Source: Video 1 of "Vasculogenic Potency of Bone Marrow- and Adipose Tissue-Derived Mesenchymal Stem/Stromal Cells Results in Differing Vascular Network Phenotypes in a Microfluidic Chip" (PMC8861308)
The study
The authors grow human umbilical vein endothelial cells (HUVECs) in fibrin gel in a microfluidic chip, alone or with stromal cells from human bone marrow (BMSCs) or fat (ASCs), and compare the vessel networks that form.

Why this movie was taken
It is the bead flow test of a living HUVEC-BMSC co-culture at day 7. A gel channel (1.3 mm wide, 250 µm high) lies between two medium channels, separated from them by microposts. HUVECs express GFP (green); BMSCs carry no stated label. HUVECs were also seeded into the medium channels on day 3 or 4. Yellow-green fluorescent 2 µm beads, seen in the same green colour, were loaded into one medium channel, with a hydrostatic pressure difference between the two channels. Single view, EVOS FL imaging system; one image every 10 s for 3 min (19 frames). No clock or scale bar in the frames shown.

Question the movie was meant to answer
Do beads enter, move through or leave the endothelial network, and where?

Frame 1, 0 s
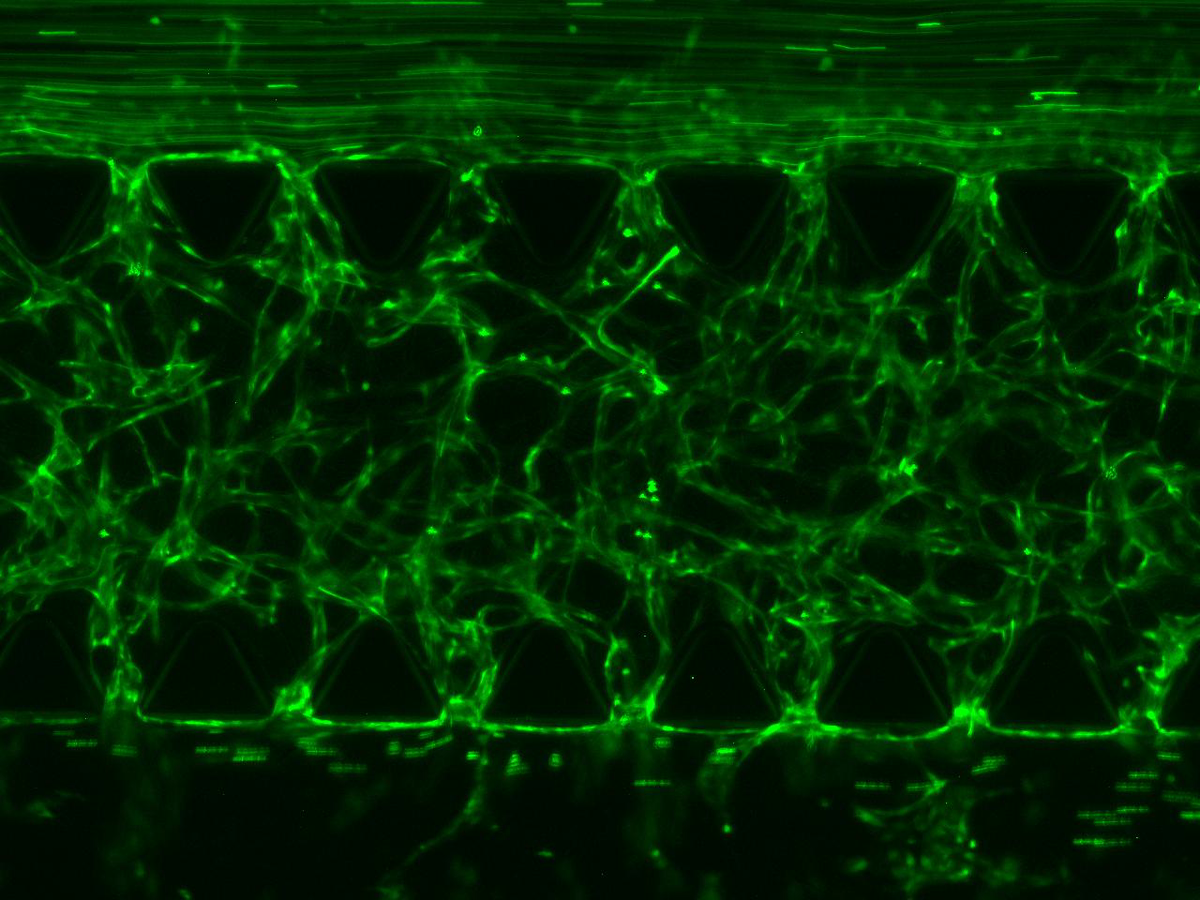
HUVECs in this fibrin gel have assembled by day 7 into a dense, branching network that spans the gel between the two rows of microposts, and some branches are already carrying beads. A bright, bent streak about 330 µm long runs from beside a loaded-side post tip to mid-gel, turning where the endothelium turns, and shorter streaks lie in other branches and near two exit-side gaps. Solid cords or scattered cracks would hardly give such paths.

GFP shows only the endothelium; any BMSCs are unlabelled, and from other work they probably support the network, in part as pericyte-like cells (PMC7726569). HUVECs also coat the gel borders and crowd into the gaps between posts, where sprouts and the seeded lining could join to form vessel mouths.

In the loaded channel, dense, long streaks show beads travelling far within one exposure. Fewer, shorter streaks lie in the opposite channel, mostly close to the gel border, so beads there move more slowly. Their position suggests that some have already crossed the network, but one image cannot show their route or exclude another source. Compact bright spots inside the gel may be arrested beads or rounded cells.

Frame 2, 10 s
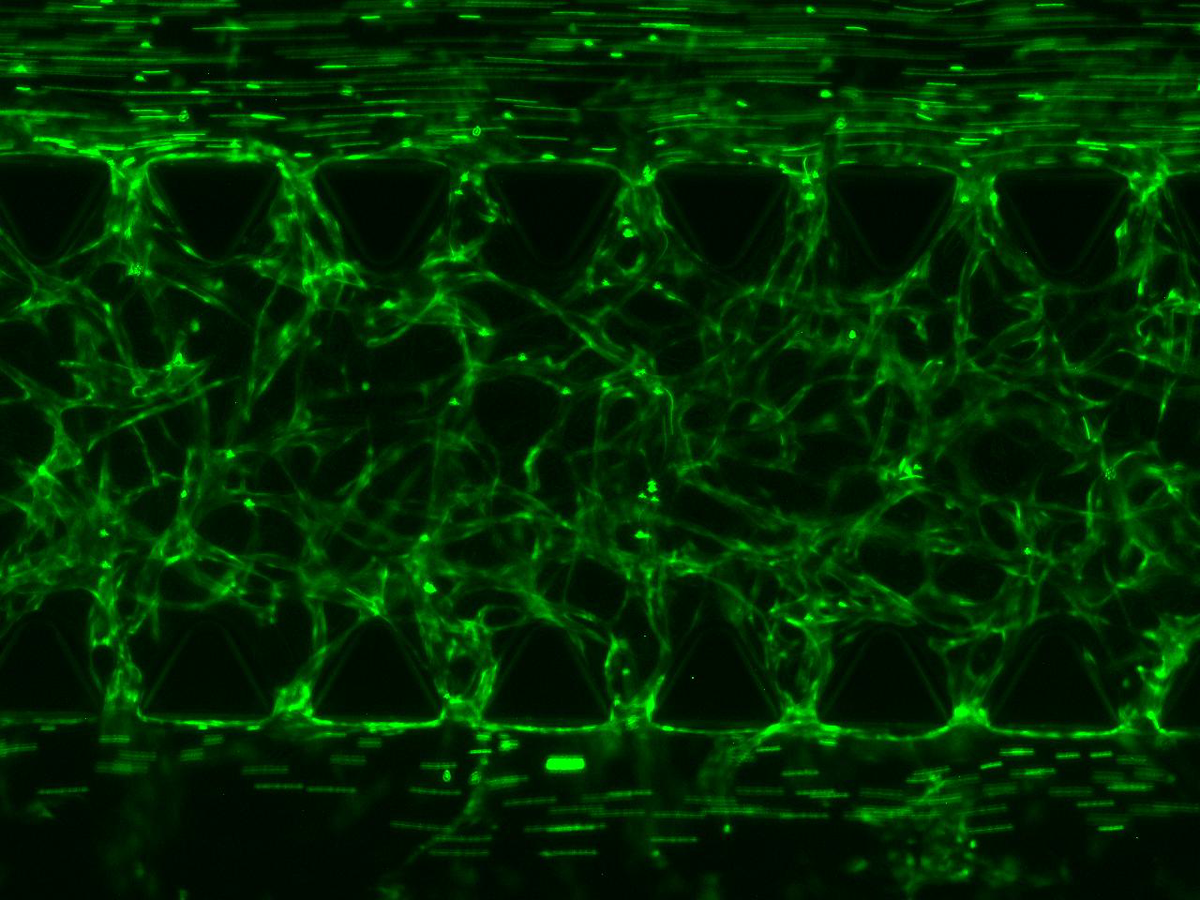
HUVEC branches in several parts of the gel are open tubes that carry flow. The bright line deep in the gel at 0 s has vanished by 10 s, a thin curved streak now follows a branch in mid-network, and others lie on the loaded side, in the exit-side network and above an exit-side post. An endothelial process could hardly retract or form that fast while its neighbours stay put, so these are beads moving through lumens during an exposure. Compact spots have also appeared or disappeared along several branches, while the tight cluster in the middle of the gel has barely moved: lodged beads, or rounded cells.

On the loaded side, a short streak stands across the channel's axial flow at the lip of a central gap and points into the endothelium, consistent with entry there.

The opposite channel now holds more beads, with longer streaks reaching farther from the gel border. This fits continued delivery through the network, although some may arrive along the channel from outside the view. Streaks in the loaded channel are shorter and more separate, so flow along it has slowed, probably as its own two ends level out. The HUVEC network itself is unchanged.

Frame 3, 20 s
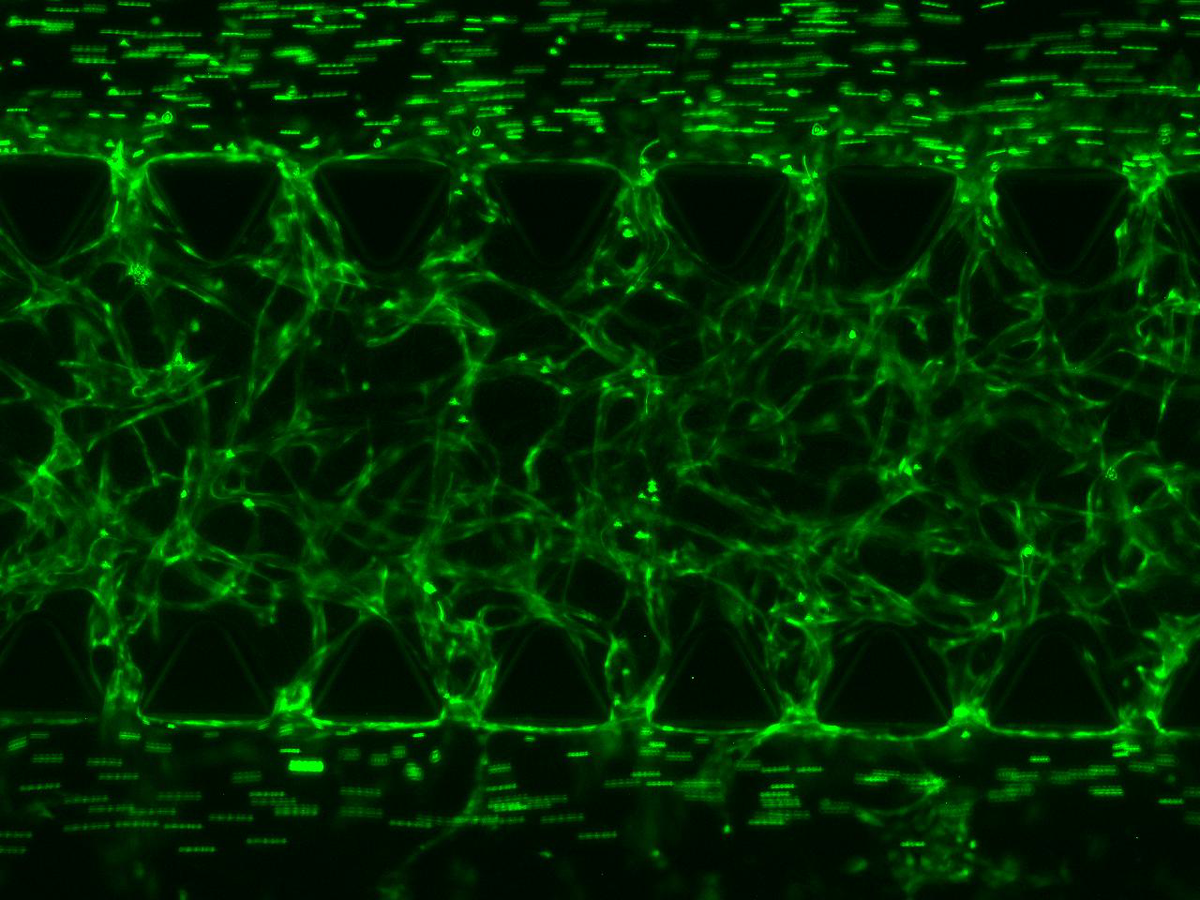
HUVEC-lined openings along the loaded channel now act as inlets. At one central gap a hooked streak curves out of the channel's parallel flow into the endothelium, and thin curved streaks continue inside the vessel throat behind it; at the next gap a slanted streak crosses the lip. A single exposure cannot give direction, but the loaded side is the likely source, so pressure probably draws beads into these mouths.

Inside the network, the mid-gel streak is replaced by a shorter one, and a new short streak lies in a branch leading toward a gap on the opposite side, so that lumen probably carries flow near the exit. The central cluster stays lodged.

Streaks in the loaded channel have shortened, so its axial flow is dying down. In the opposite channel, a large bright body, probably a bead clump or shed cell, has drifted about 600 µm along the channel in 10 s, near 60 µm/s. Beads there are therefore carried past several exits and may have come from any of them. The HUVEC network is unchanged.

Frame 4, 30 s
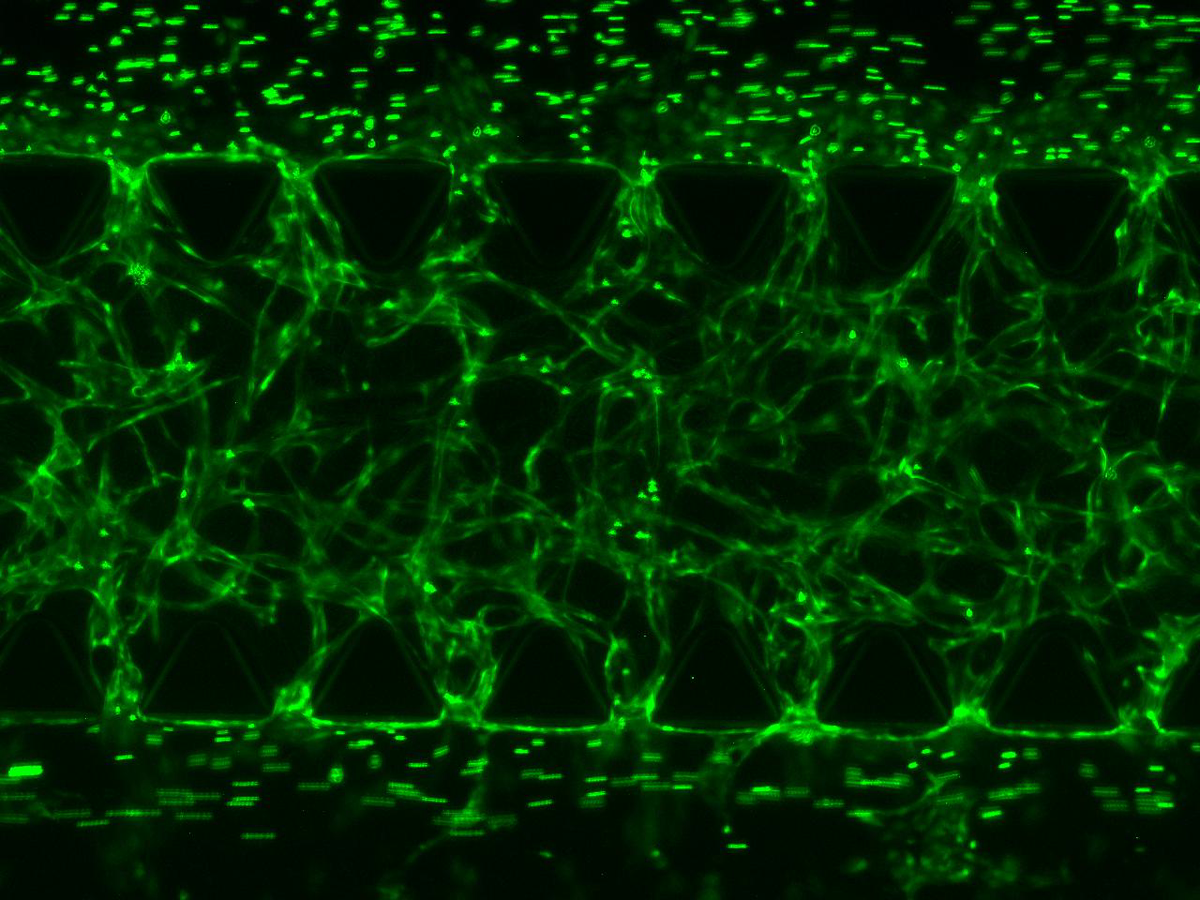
The HUVEC network keeps taking in and passing beads even as flow along the loaded channel dies down. The hooked inlet streak has gone, but curved streaks now fill the vessel throat just inside that same gap, and a thin, long streak runs down the branch leading to the central cluster. Other streaks lie in branches toward both ends of the gel, so many lumens carry flow at once.

Streaks in the loaded channel have shortened, many nearly to dots. Those in the opposite channel now match or exceed them, so its axial flow is not simply a copy of the loaded channel's, and the lumen streaks stay long while the loaded channel slows. The pressure across the gel has therefore probably not collapsed with it.

At one exit-side gap, compact spots have newly appeared within the HUVEC-lined mouth, while short streaks lie just beyond it. These are probably beads leaving a lumen, though the 10 s gaps hide their path. Several bright spots in nearby branches stay put: probably lodged beads or rounded cells.

What appears to be the same large body has moved a further 650 µm or so along the opposite channel, so axial transport can mix beads from several exits. The HUVEC branches themselves are unchanged.

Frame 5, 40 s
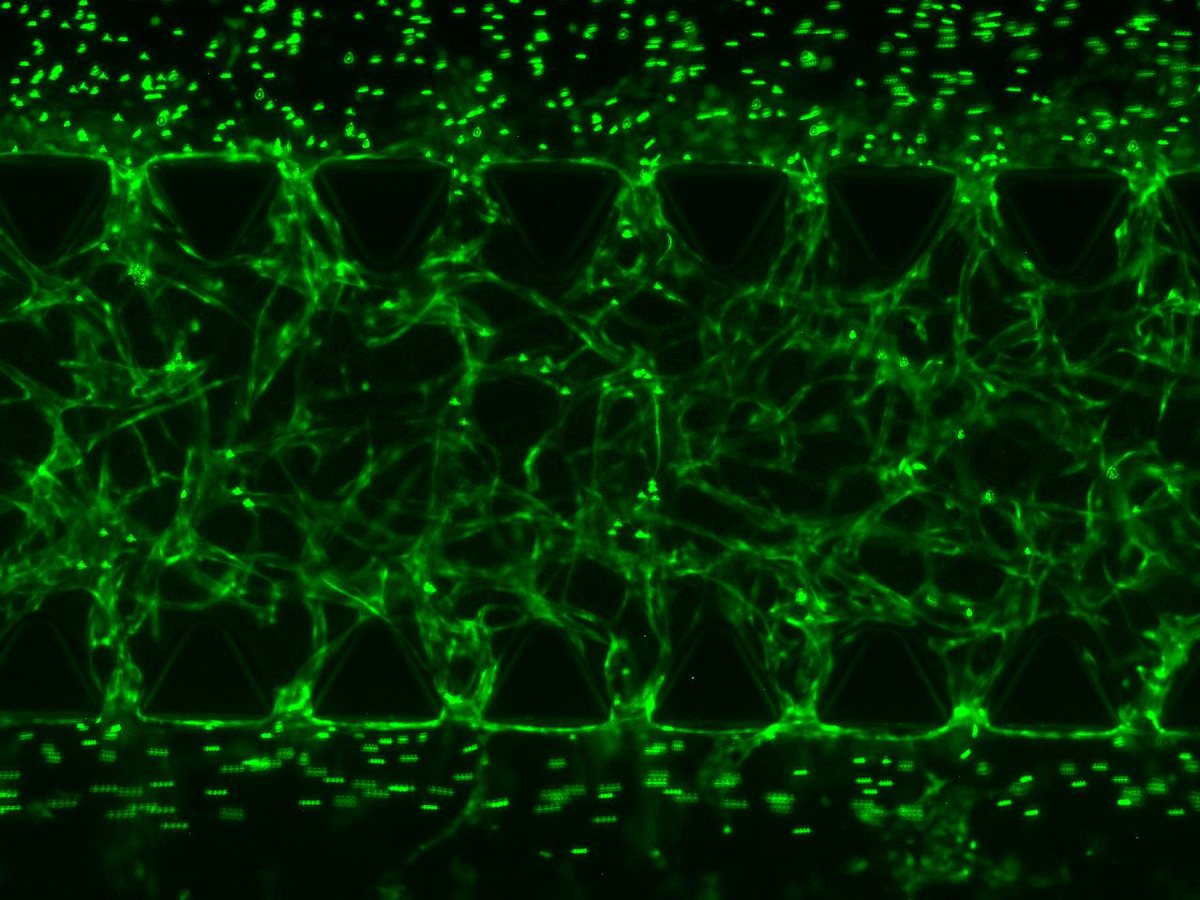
Several HUVEC lumens are still carrying beads even though bulk flow has nearly stalled in part of the loaded channel. Slanted streaks cross the lips of two neighbouring central gaps, a curved one lies inside the first of these inlets, a long one again runs along the branch leading to the lodged central cluster, and others follow branches over a post and near a gap on the exit side. These segments, visited at different depths, support perfusion through the endothelium from inlets to exit region, but they do not prove one continuous route.

Near the exit side, a few new compact spots have joined or settled near stationary ones, probably beads slowing or catching at narrow or sluggish branches. The spots inside the exit mouth have gone, while streaks remain just outside it, consistent with beads leaving.

Loaded-channel beads are now almost dots toward one end but slightly longer toward the other. Drainage into the network along the way could produce this, though changing reservoir pressure may contribute. Opposite-channel streaks have also shortened. The HUVEC branches have not visibly remodelled.

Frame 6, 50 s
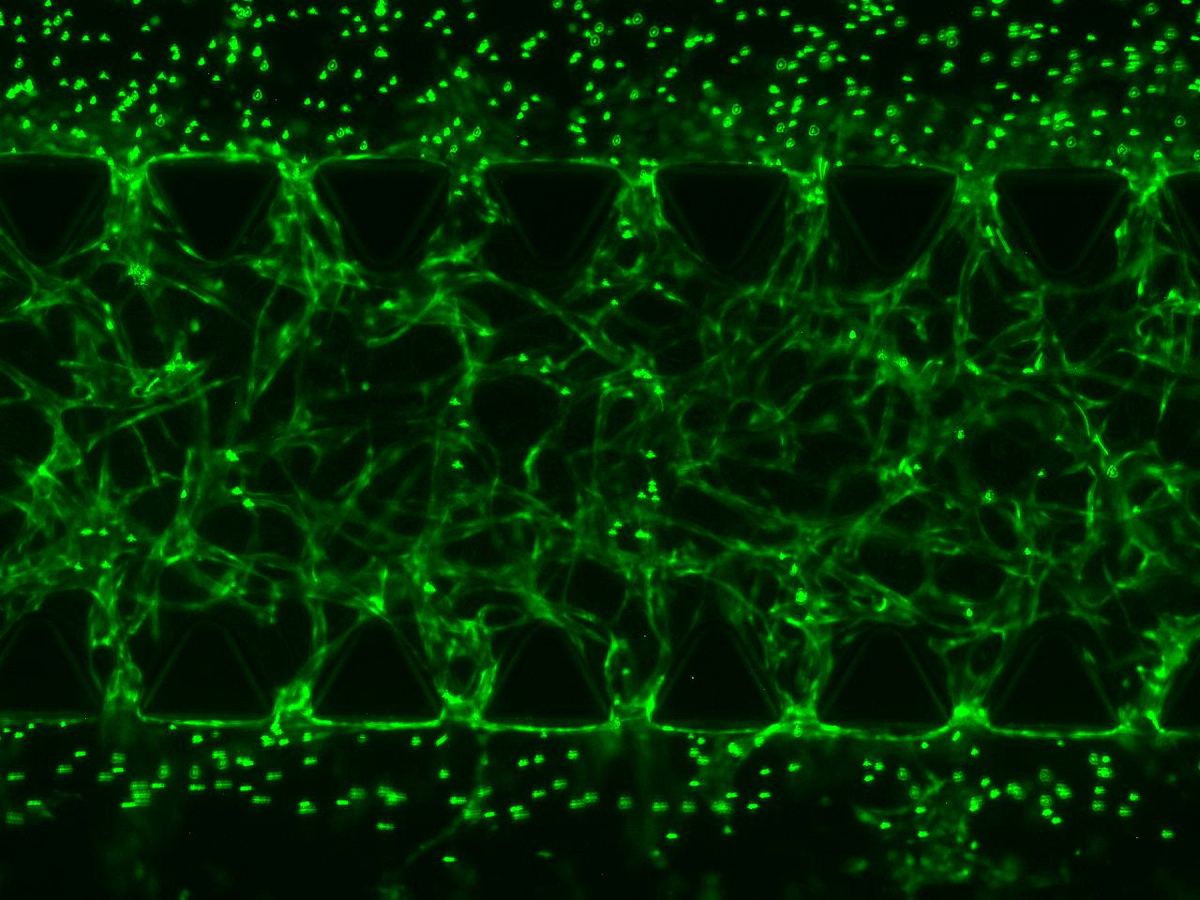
Pressure is still driving beads through HUVEC lumens although flow along both medium channels has almost stopped. Channel beads are now dots or very short streaks, yet new bright curved streaks follow a branch bordering a large gel space, and the longest lumen streaks reach roughly 100–130 µm in one exposure, outrunning the beads outside. Flow through narrow vessels and flow along the channels therefore appear partly independent: pressure is probably evening out along each channel, while the resistive network preserves more of the difference between them.

Entry also continues. Steep streaks stand in the lips of two central inlets while the beads around them are nearly still, so the mouths draw locally.

The long streak leading to the central cluster has shrunk to a trace, and a compact spot now sits just upstream of the cluster, possibly a bead that slowed behind those lodged there. New spots line the branch feeding one exit-side gap, and a bead lies at that mouth. At the next gap, a short slanted streak sits just outside the endothelium, unlike the axial flow, consistent with outflow there. No complete crossing is traceable, and the HUVEC network is unchanged.

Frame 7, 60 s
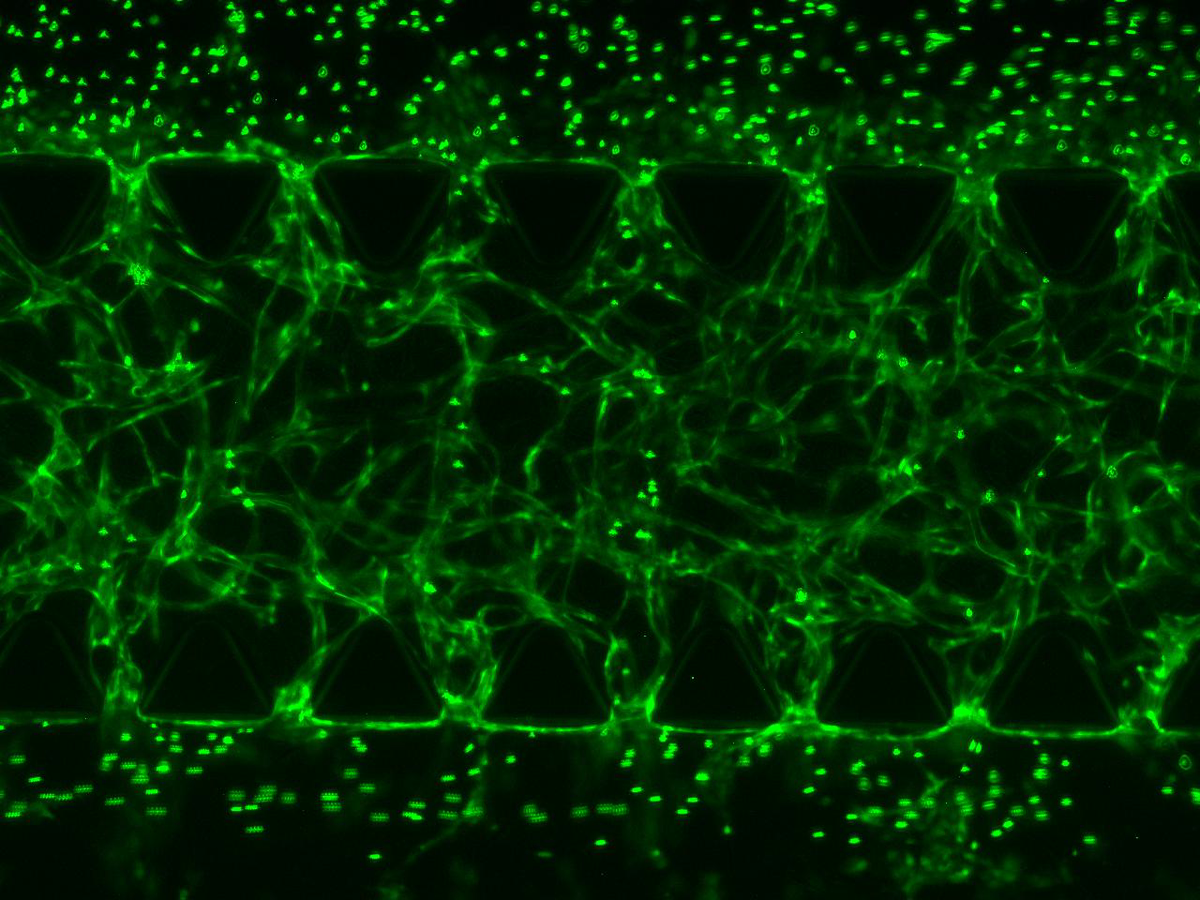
HUVEC lumens on the exit side are still carrying beads faster than most channel beads move. A long, thin streak now follows a branch running to the tip of an exit-side post, and a shorter one lies in a neighbouring branch. The bright streaks along one side of the large gel space have given way to a thin one closer to the space, with two more following in line through branches that lead toward an exit-side gap. Perfusion is therefore spread across several branches, with individual beads passing only intermittently, and these aligned segments probably belong to one connected route.

Beads have left one exit mouth, and a slanted streak again lies just outside the next. A slanted pair has appeared beyond another gap farther along, at the end of that line of streaks, so outflow probably occurs at several mouths. In one branch, a new spot beside stationary ones suggests another bead has slowed or lodged; the central cluster remains.

Streaks in the loaded channel have lengthened slightly toward one end, whereas those in the opposite channel are longest toward the other. This fits fluid draining through the network and collecting along the exit side, although reservoir imbalances could contribute. No complete crossing is traceable, and the endothelium is unchanged.

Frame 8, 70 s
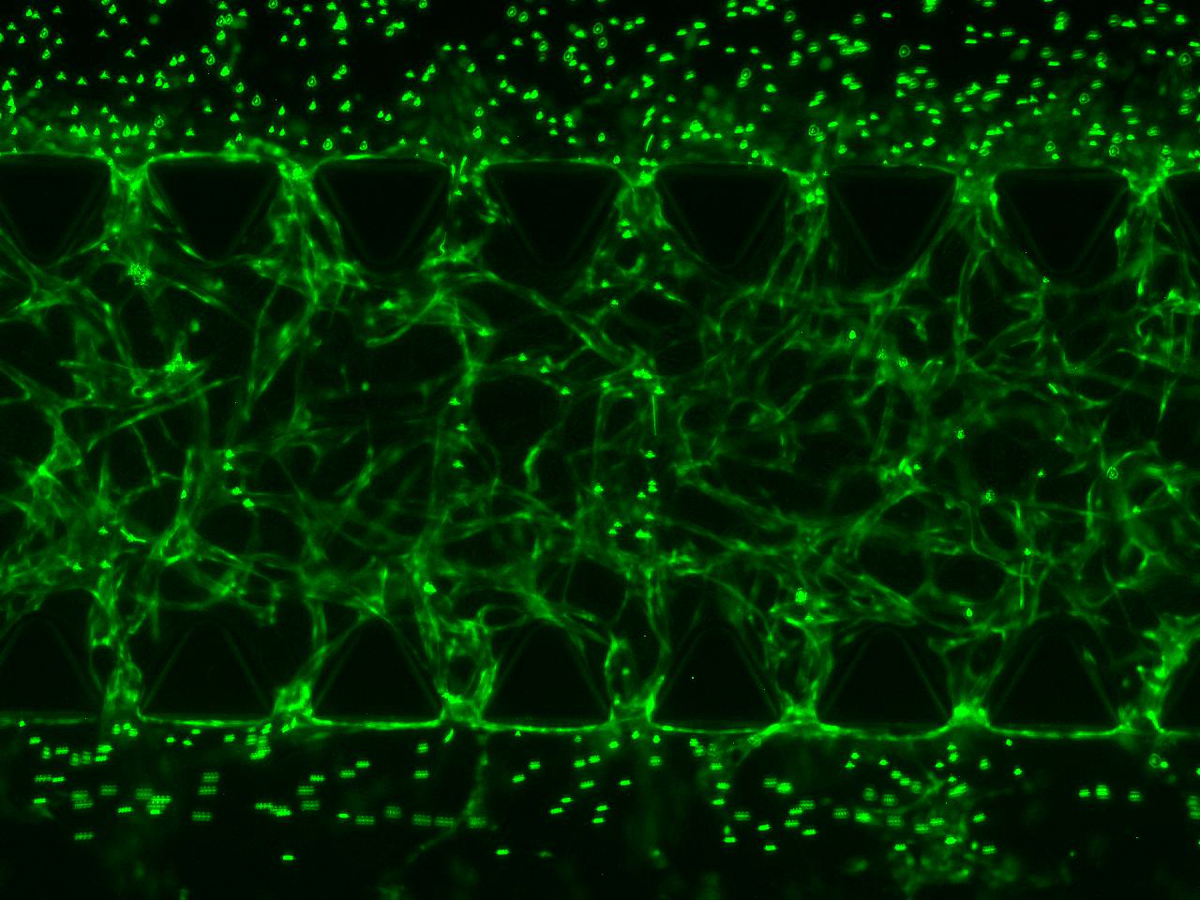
HUVEC lumens are still passing beads from inlet to exit regions, and a lodged bead does not block its vessel. On the exit side, a streak now lies directly across a compact spot that has held the same position since 40 s, and the spot is still visible within it, so another bead has probably run past the lodged one. Nearby spots have not moved, and the streak near the post tip has gone.

On the loaded side, short streaks crossing the channel's axial flow now lie at two central gaps, consistent with entry. In line with one of them, a long thin streak leads toward the lodged central cluster, whose beads remain in place, so the lumen upstream still carries flow despite them. Near the other end of the gel, streaks again follow the branches that carried the aligned ones at 60 s, so that route is used repeatedly.

Beyond one exit-side gap, beads now gather in a short trail from the HUVEC-lined mouth, and a slanted streak lies just outside the next, strengthening the case for outflow at several mouths. No complete crossing is traceable. Channel flow and the endothelium have changed little.

